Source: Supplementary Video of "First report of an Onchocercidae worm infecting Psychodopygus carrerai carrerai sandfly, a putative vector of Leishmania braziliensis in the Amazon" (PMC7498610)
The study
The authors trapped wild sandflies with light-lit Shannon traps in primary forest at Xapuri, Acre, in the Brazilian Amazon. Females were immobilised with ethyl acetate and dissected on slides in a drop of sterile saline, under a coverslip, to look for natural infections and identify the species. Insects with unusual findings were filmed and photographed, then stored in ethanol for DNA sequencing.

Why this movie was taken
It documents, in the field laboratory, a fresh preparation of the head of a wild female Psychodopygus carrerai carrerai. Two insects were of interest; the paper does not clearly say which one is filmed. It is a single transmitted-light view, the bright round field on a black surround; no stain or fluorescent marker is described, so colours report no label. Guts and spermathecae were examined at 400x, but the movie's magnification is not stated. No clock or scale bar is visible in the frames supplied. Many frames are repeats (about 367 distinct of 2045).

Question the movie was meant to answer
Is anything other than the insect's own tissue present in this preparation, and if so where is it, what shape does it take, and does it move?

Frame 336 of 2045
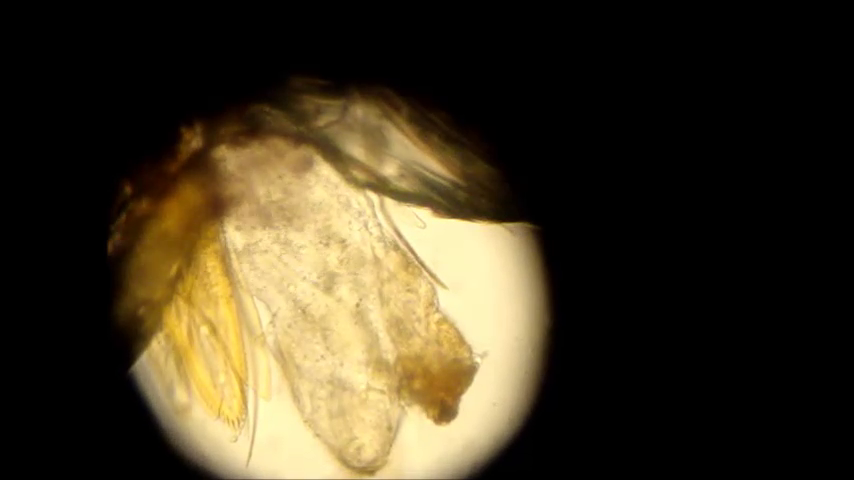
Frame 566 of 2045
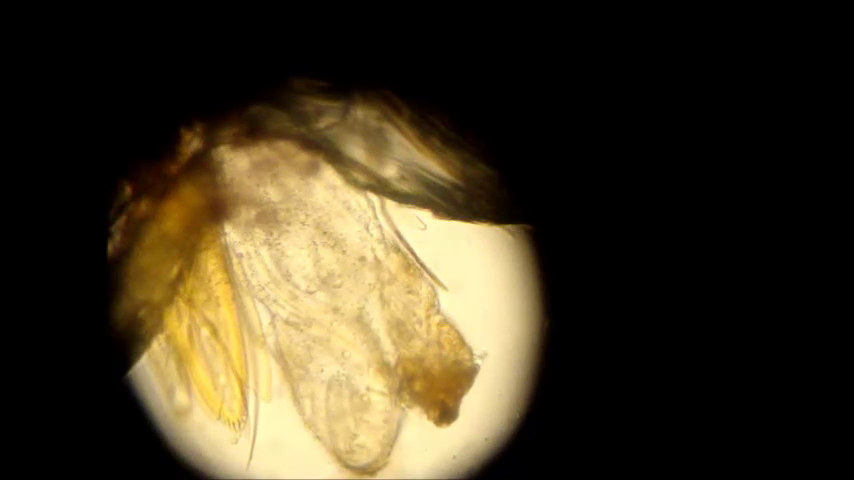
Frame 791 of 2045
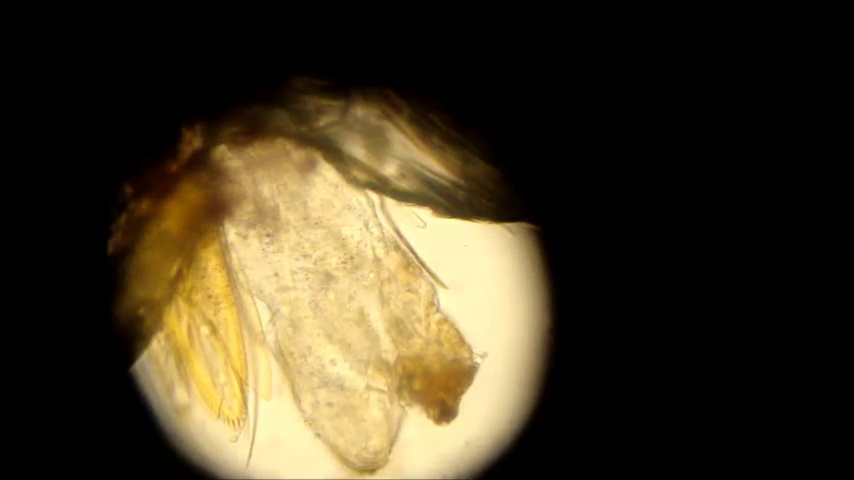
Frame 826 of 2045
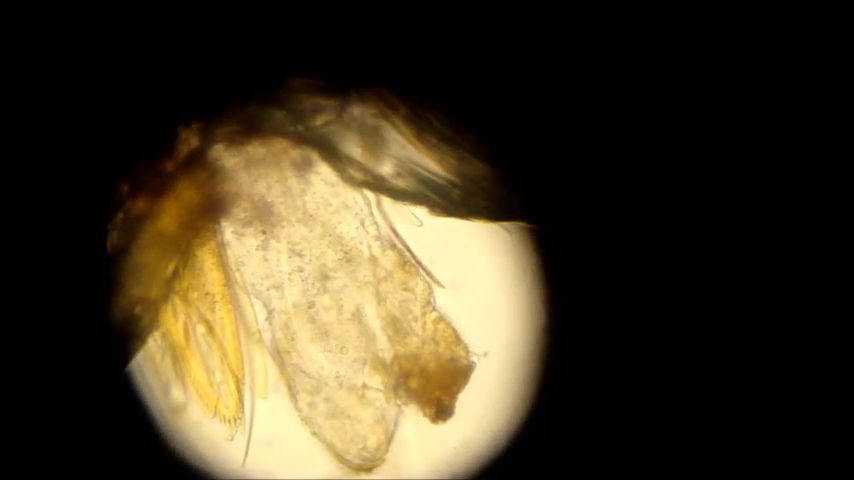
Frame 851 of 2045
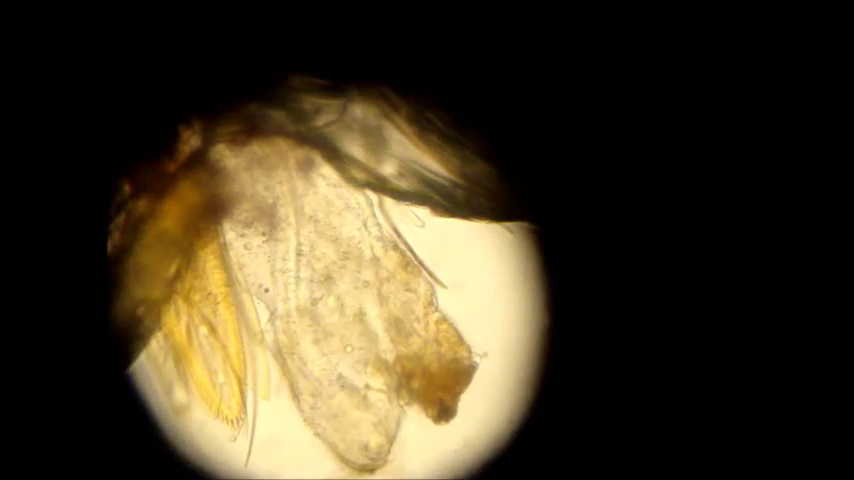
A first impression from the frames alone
A live, long, smooth-sided worm, almost certainly a nematode, folded inside a soft lobe of a wild female sandfly's head. Seen: smooth parallel-sided bands bend, sweep past granules, reverse curvature and form U bends (367-523, 628, 861-994, 1203-1421, 1517-1831), while blades, process and clump share only the drift of the view. Established: filarial larvae of other blood-feeding flies gather in the head and mouthparts before leaving during a bite. Inference: a nematode larva here would be at a plausible exit site in a sandfly. Position alone does not prove vector competence, stage or species.

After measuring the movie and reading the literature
Live worm moving inside a sandfly's head
A live threadlike worm bends, folds and coils inside a soft lobe of one wild Amazonian sandfly's head, which is what the source paper itself reports and identifies by DNA as a filarial nematode larva.

First, what could not be tested: the worm's morphology, the identity of the lobe by section, the number of worms, and transmission. There is one movie of one fly and no uninfected control.

What is seen is clear. A sandfly's head should contain nothing long, smooth and self-moving. Within the pale lobe beside the toothed blades, a smooth-sided band bends into an S (frame 365), lies along the left wall (421), folds into a hairpin (629), sweeps back (1250-1450) and settles in nested coils at the base (1633-1829).

The movement is real. After alignment on the blades, the lobe changed more than every static control in 454 of 454 comparisons over 20 frames, and more than twice the largest control in 415. Correcting for contrast does not remove this: lobe patterns correlate at 0.66 over 20 frames, static regions at 0.98 or above. Kymographs show bands sweeping across the lobe and bends travelling along it, while the blades draw flat lines. It is not equally active throughout: 39 comparisons fall below twice the control, including much of the final coil. The first reader's start at frame 336 is late, since a loop is in the tip by frame 49. One folded worm is favoured, but two are possible.

The movie shows a worm; the paper supplies its identity. Parasite COI from both infected flies was identical and nearest to Onchocerca at 90-91%. The mitochondrial trees place it with Onchocerca, with 72% support on 12S and 90 drawn on COI, where the text says 99%. ITS1 cannot separate it from Brugia, Loa or Wuchereria. The family is therefore firm, the genus less so. Infective third stage is inferred by the authors from position and activity, with the caveat stated.

The compartment is less certain than the worm. One larva was in the labium, the other appeared after squashing; the filmed fly is not named, and labium becomes labrum later in the text. In mosquitoes, third-stage filariae wait in the labial sheath and leave through the labellum, so the labium makes sense, but a dissected head cannot show transmission.

None of this is new. The title, abstract, Figure 1, video legend and Discussion report this larva and its active movement. My searches found no later work naming its host or species. The observation is confirmed and the interpretation supported, but it is the paper's own headline result, so it scores low.

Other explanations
1) Camera drift, focus or compression: rejected; the lobe exceeds every control in 454 of 454 pairs, also after correcting for contrast, and the blade kymograph is flat; under 1%. 2) Insect tissue such as muscle, trachea or salivary duct: against it, the band reverses curvature and coils from one end of the lobe to the other, and filarial DNA was recovered; for it, both band ends are hidden; about 1%. 3) Another nematode (mermithid, tylenchid, steinernematid): the movie alone cannot exclude it; filarial COI, 12S and ITS1 argue against it; about 3%. 4) Two larvae rather than one folded larva: side-by-side bands and nested coils allow it; the bands often move together, which favours folding; about 15%, untested. 5) The lobe is displaced or squashed head tissue rather than the labium: not excluded, since one of two flies had its head squashed; about 40%.

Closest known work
Nearest opened: PMC7498610, the source paper: same movie, observation and interpretation, plus DNA. Left as new: only the motion measurement, the earlier onset of movement and the unresolved worm count, none of them a biological finding. It cites Madathamugadia wanjii in Phlebotomus duboscqi as the earlier onchocercid report in sandflies (that paper not opened). PMC7789620 (opened, passages): L3 of Dirofilaria immitis and Brugia malayi in mosquitoes migrate to the proboscis and emerge from the labellum or labial sheath; same site logic, different vector and worm. PMC12567449 (not opened, search abstract only): nematode peptides in Moroccan Phlebotomus papatasi. PMC13550097 (opened by word search: Xapuri, sandfly, Psychodopygus, MH049488; no match): filarioid DNA in bats of Rio Branco, Acre; no link shown.

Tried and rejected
Drift, compression or higher local contrast as the cause of motion: rejected. Continuous movement throughout: narrowed, since 39 of 454 pairs are below twice the largest control. Splices behind the sudden postures at 353-361 and 1629-1633: control change stays low (0.003-0.006), so they look like fast movement, but skipped frames cannot be excluded. Counting worms from profile lines: unresolved. Onset at 336: rejected, a loop is visible at 49-209. Absolute size and speed: not possible, no scale or clock. Later host or species identification: none found, within openly licensed papers only.

